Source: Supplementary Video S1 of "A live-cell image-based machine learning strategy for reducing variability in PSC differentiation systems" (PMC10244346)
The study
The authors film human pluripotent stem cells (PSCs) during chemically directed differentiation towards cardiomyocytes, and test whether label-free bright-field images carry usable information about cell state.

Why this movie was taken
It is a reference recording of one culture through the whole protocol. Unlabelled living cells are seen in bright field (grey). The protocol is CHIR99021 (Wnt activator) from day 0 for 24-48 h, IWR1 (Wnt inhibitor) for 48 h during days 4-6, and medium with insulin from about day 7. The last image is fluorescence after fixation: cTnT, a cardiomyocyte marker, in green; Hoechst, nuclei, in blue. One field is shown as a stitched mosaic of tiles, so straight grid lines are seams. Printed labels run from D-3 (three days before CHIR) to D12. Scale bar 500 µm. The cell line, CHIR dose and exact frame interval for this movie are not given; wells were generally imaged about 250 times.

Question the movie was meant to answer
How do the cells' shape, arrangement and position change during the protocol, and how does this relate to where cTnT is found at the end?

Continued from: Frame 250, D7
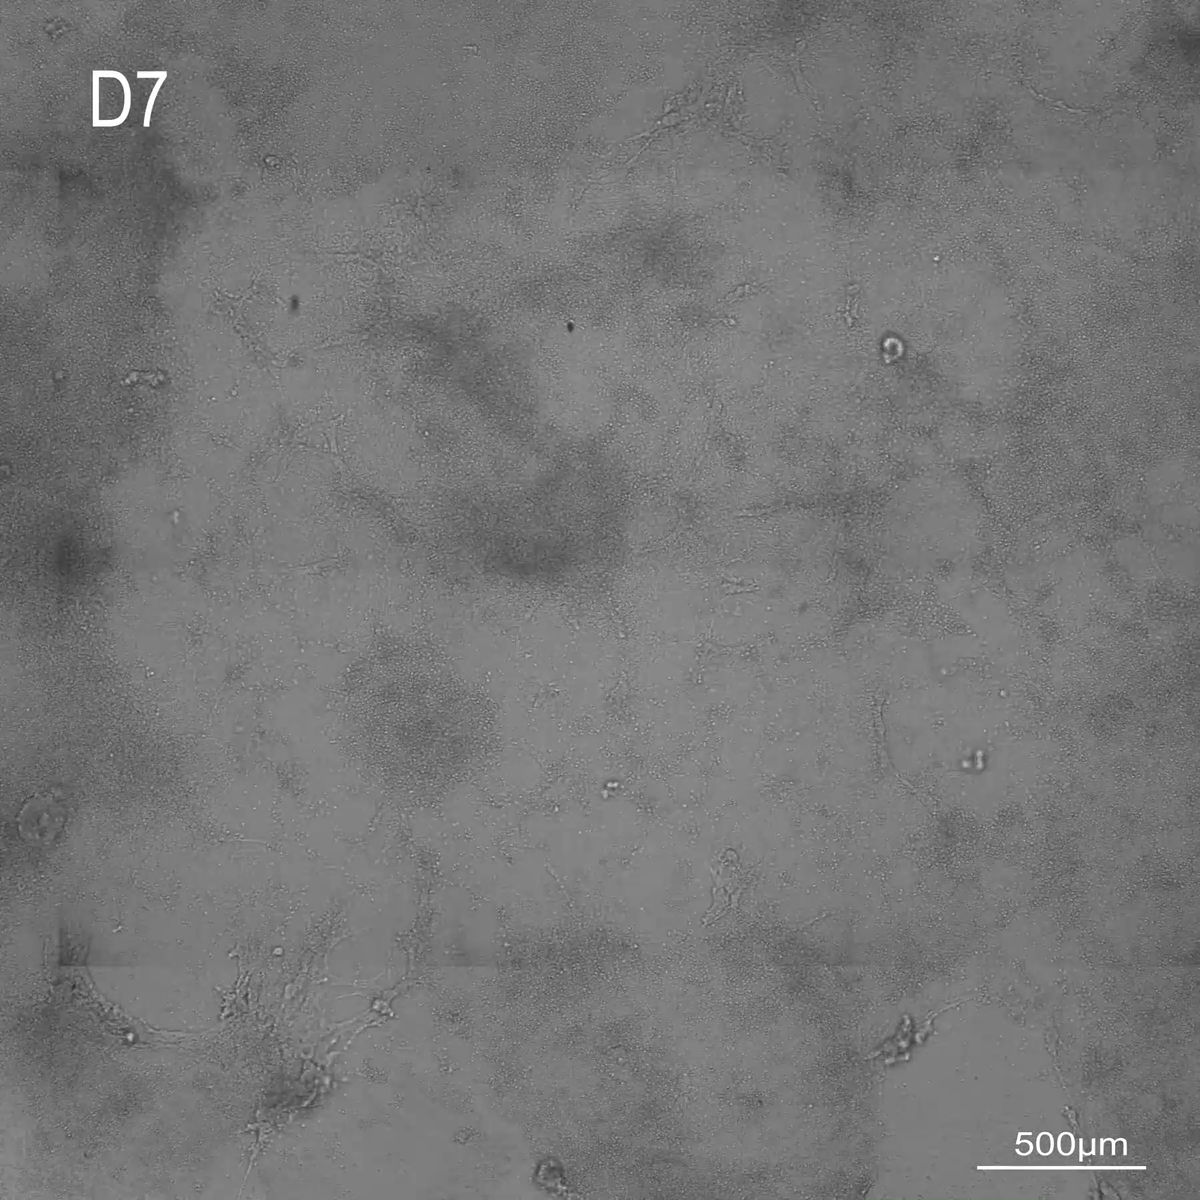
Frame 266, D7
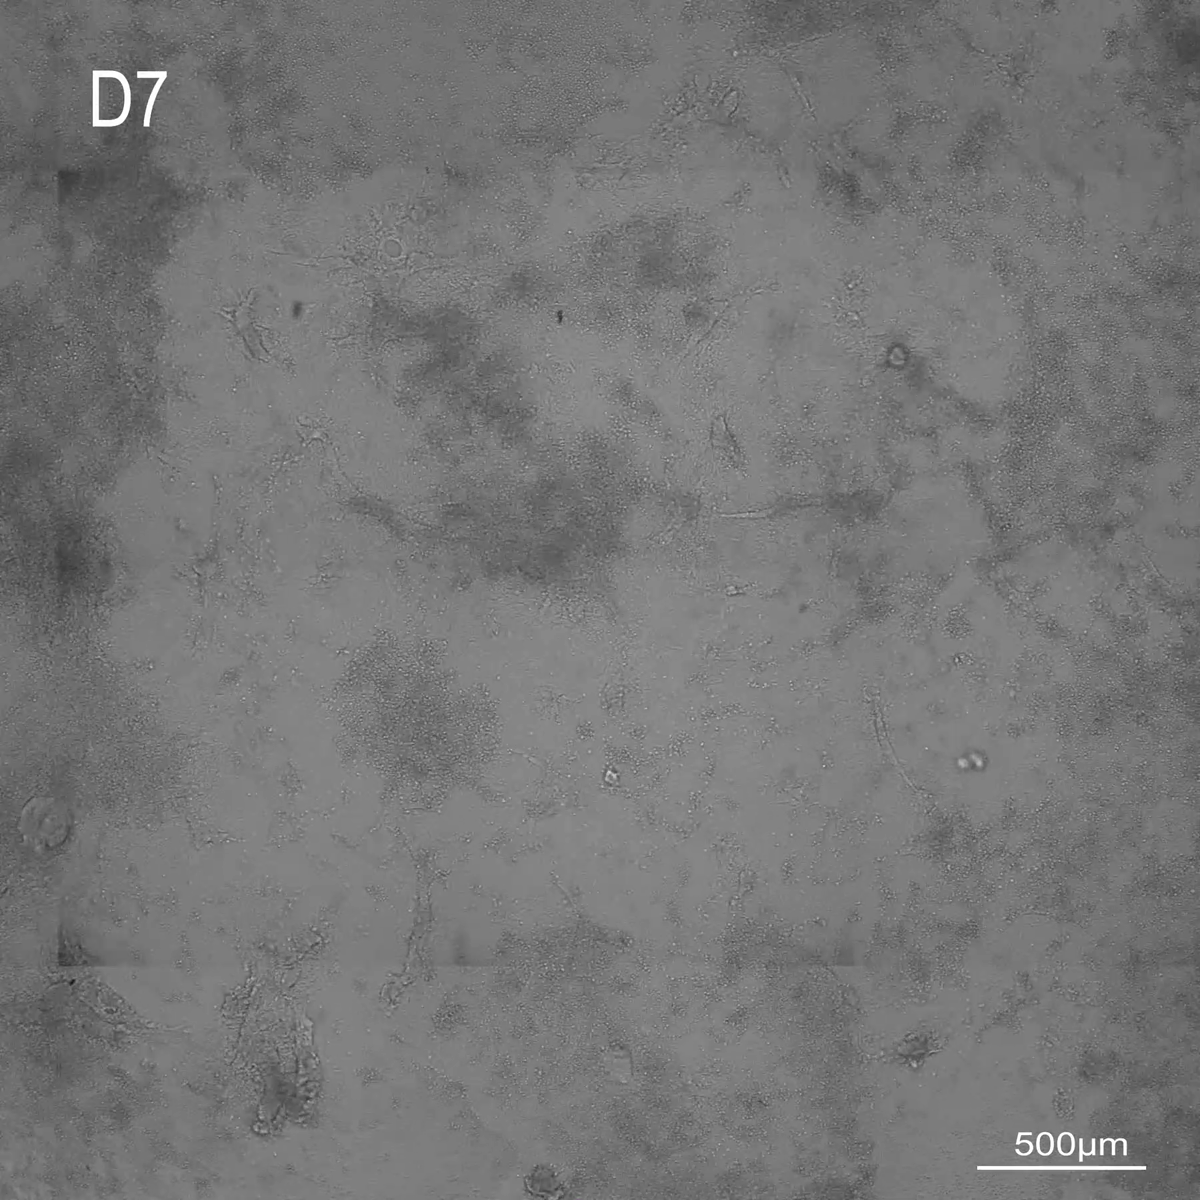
The tissue is consolidating rather than rearranging: its dense domains keep their positions while their borders sharpen gradually through D7. The roughly 450 µm domain left of centre stays in place, whereas the one above it becomes lobed and the right-hand layer more coarsely clumped. Local packing and cohesion, with thinning between clumps, would explain this steady change better than the abrupt handling or focus steps seen earlier.

The torn-looking regions are settling. Early in this interval the lower-left cluster draws in most of its radiating bundles, leaving a compact, elongated mass, probably because actomyosin tension exceeds adhesion at the outer attachments. The lower-right cluster loses its long extension, and granular patches appear in the nearby smooth area, suggesting partial re-covering by cells. Elsewhere short refractile ridges form, probably where the thin layer puckers under tension.

In other work, progenitors begin turning on sarcomere genes around this time, and insulin supports survival and growth, but neither cardiac identity nor beating can be judged here.

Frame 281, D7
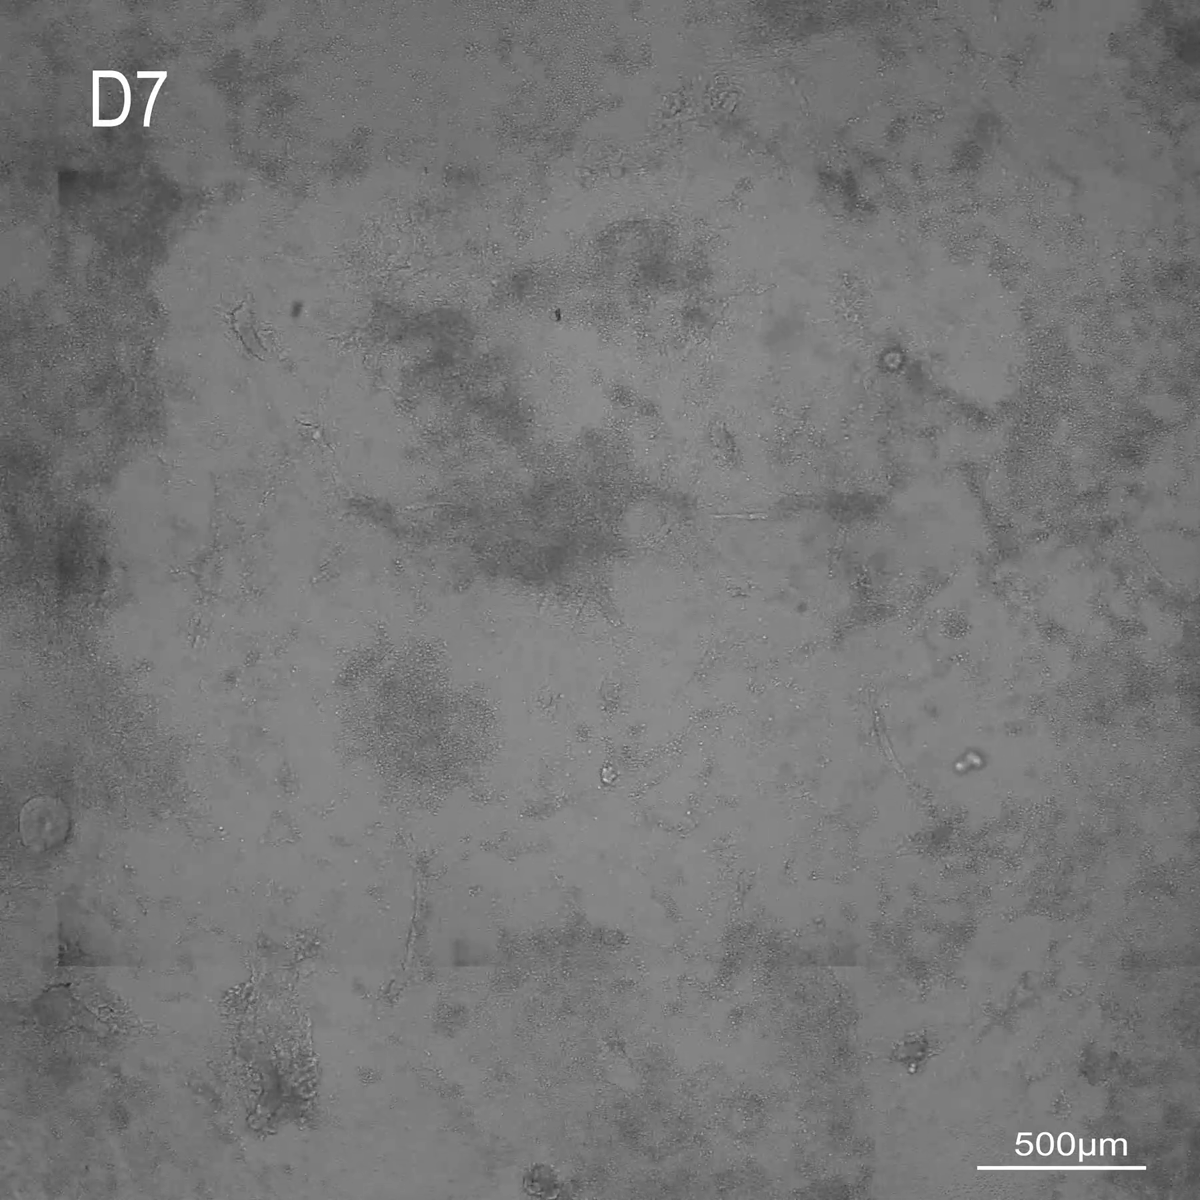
The layer tightens abruptly and then relaxes over the rest of this D7 interval, without lasting rearrangement of its main domains. Early on, the lower-left cluster draws into a rounder, bumpy mass with radiating bundles, while a curved fold opens beside the left-hand dense domain. Over subsequent frames the fold disappears, the cluster lengthens again, and the strand beneath the roughly 450 µm domain regains its line. Many refractile ridges seen earlier, especially in the upper half, also flatten.

A connected sheet under actomyosin tension would deform and recover this way; handling or a medium change may have triggered the sudden step, and focus may exaggerate it. Recovery over several frames looks too slow for single beats, though sparse sampling cannot exclude beating. This supports my puckering interpretation but corrects my account of the bundles: their earlier withdrawal was probably also reversible relaxation, rather than failure of outer attachments. Cardiac identity remains unreadable.

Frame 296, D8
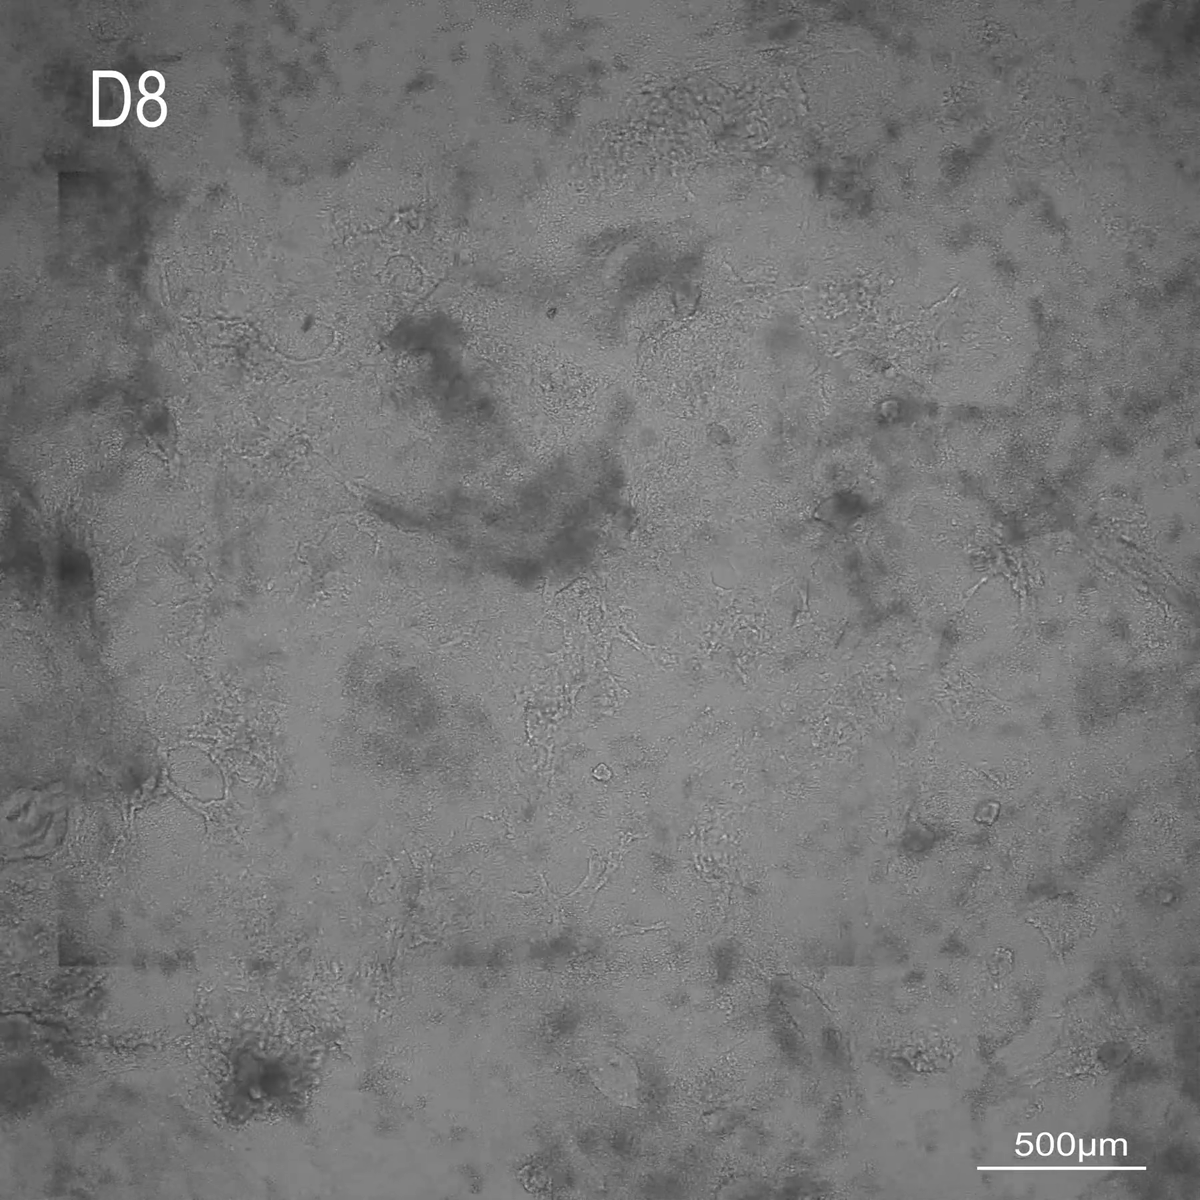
The tissue tightens again as D8 begins, eases slowly, then tightens once more at the end of the interval, now as a visible network of refractile cords. At the first step the lower-left cluster gains a dark core with radiating bundles, ridges sharpen across much of the layer, and a ring of cells, roughly 150 µm across, forms beside the left-hand dense tissue. Its inside is not bare: finely cobbled, flat cells pave it, so the ring probably belongs to a contractile sheet drawn back over or around a flatter layer. The ring narrows to about 90 µm over the following frames, then widens abruptly.

This is real movement rather than focus alone, because a dark particle riding on the upper-left tissue shifts about 37 µm and turns by about 60° at the first step, then drifts most of the way back. The central domain becomes narrower and sharper-edged, whereas the roughly 450 µm domain below it turns faint and patchy without recovering, so my view that the main domains escape lasting rearrangement no longer holds. Handling may trigger these steps. Developing cardiomyocytes often begin beating around now in other work, but this sampling cannot distinguish beats from sustained contraction.

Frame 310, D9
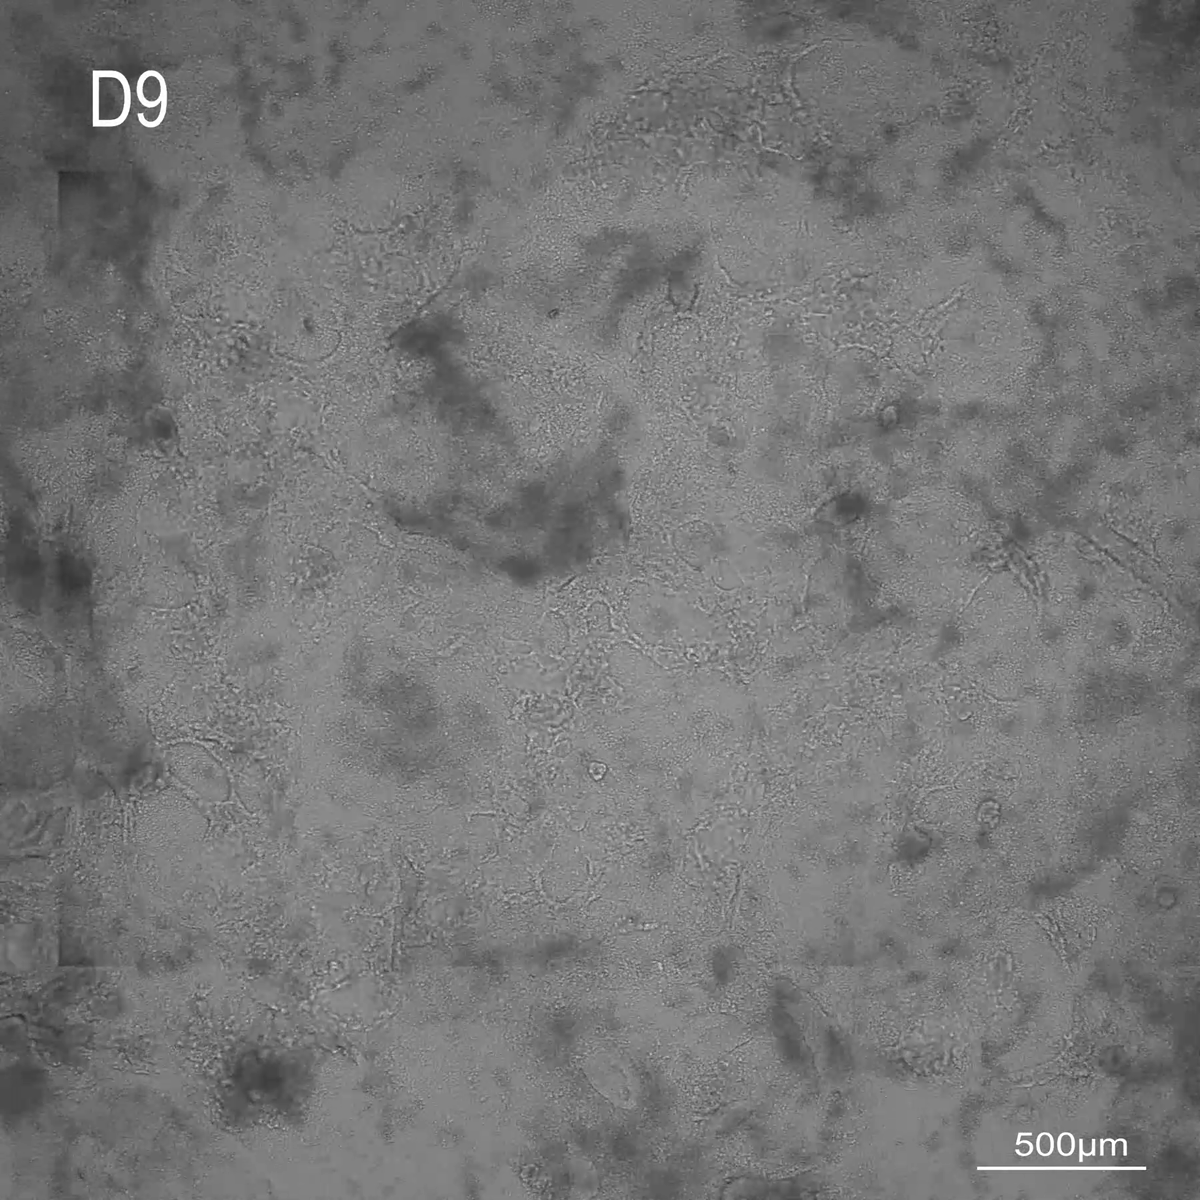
The tissue keeps its layout through most of D8, easing only slightly, then shifts its tension pattern abruptly at the D9 label. Dense domains, including the central one and the faint patch below it, barely move for most of the interval, so cells there seem well anchored to the dish or to each other. The thinner tissue is less fixed: the particle on its upper-left part slowly turns and drifts about 24 µm, as it did during the earlier easing, then jumps back and swings round at the step. The ring beside the left-hand dense tissue stays a stable oval, then skews and narrows, as the central domain's left-hand tail draws in and a node above the ring rounds up. New curved folds frame smooth areas near the upper centre and lower centre, while the lower-left cluster's radiating bundles become less distinct.

Some sites slacken as others pucker, which suits redistribution of actomyosin tension in a connected sheet better than uniform contraction. The timing at a label change suggests a medium change or handling, with refocusing probably sharpening the texture. The mobile cords, as well as the stable domains, could include cardiomyocytes, but bright field shows neither cTnT nor beating here.

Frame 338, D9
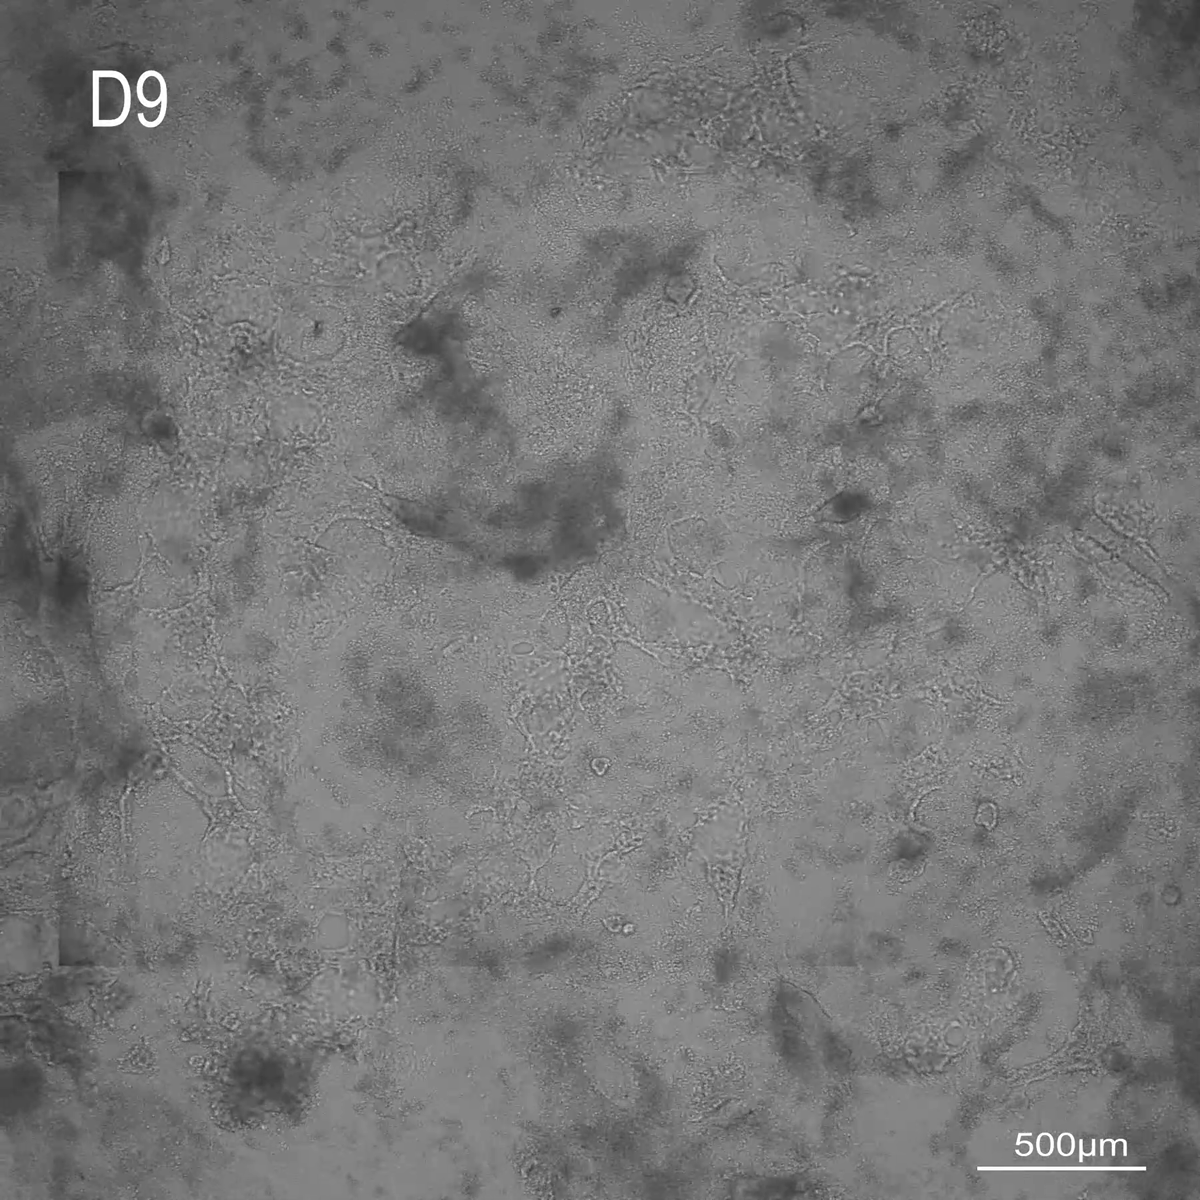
The tissue keeps its domain layout through D9 while tension gathers into a network of strands. The central domain and the faint patch below it stay in place. Between the domains, cell cords become sharper and straighter: the ring beside the left-hand dense tissue turns from a rounded oval into a more angular, drawn-out frame, and a cord running down from the adjoining node becomes distinct. Part of this comes in a small step midway through D9, and the rest builds slowly. The small dense node right of centre tapers into a spindle, as expected if it is pulled from opposite sides, and the central domain's left tail is now tethered by fine lines.

Cells probably pack into load-bearing cords by actomyosin contraction. The areas between them are not empty: cobbled, flat cells still pave the inside of the angular frame and the patch below it. Slow focus drift could sharpen the edges. Because some of the tightening is progressive, handling is probably not its only driver, as my earlier notes tended to imply. Non-myocytes can contract too, so the cords do not reveal cardiac identity.

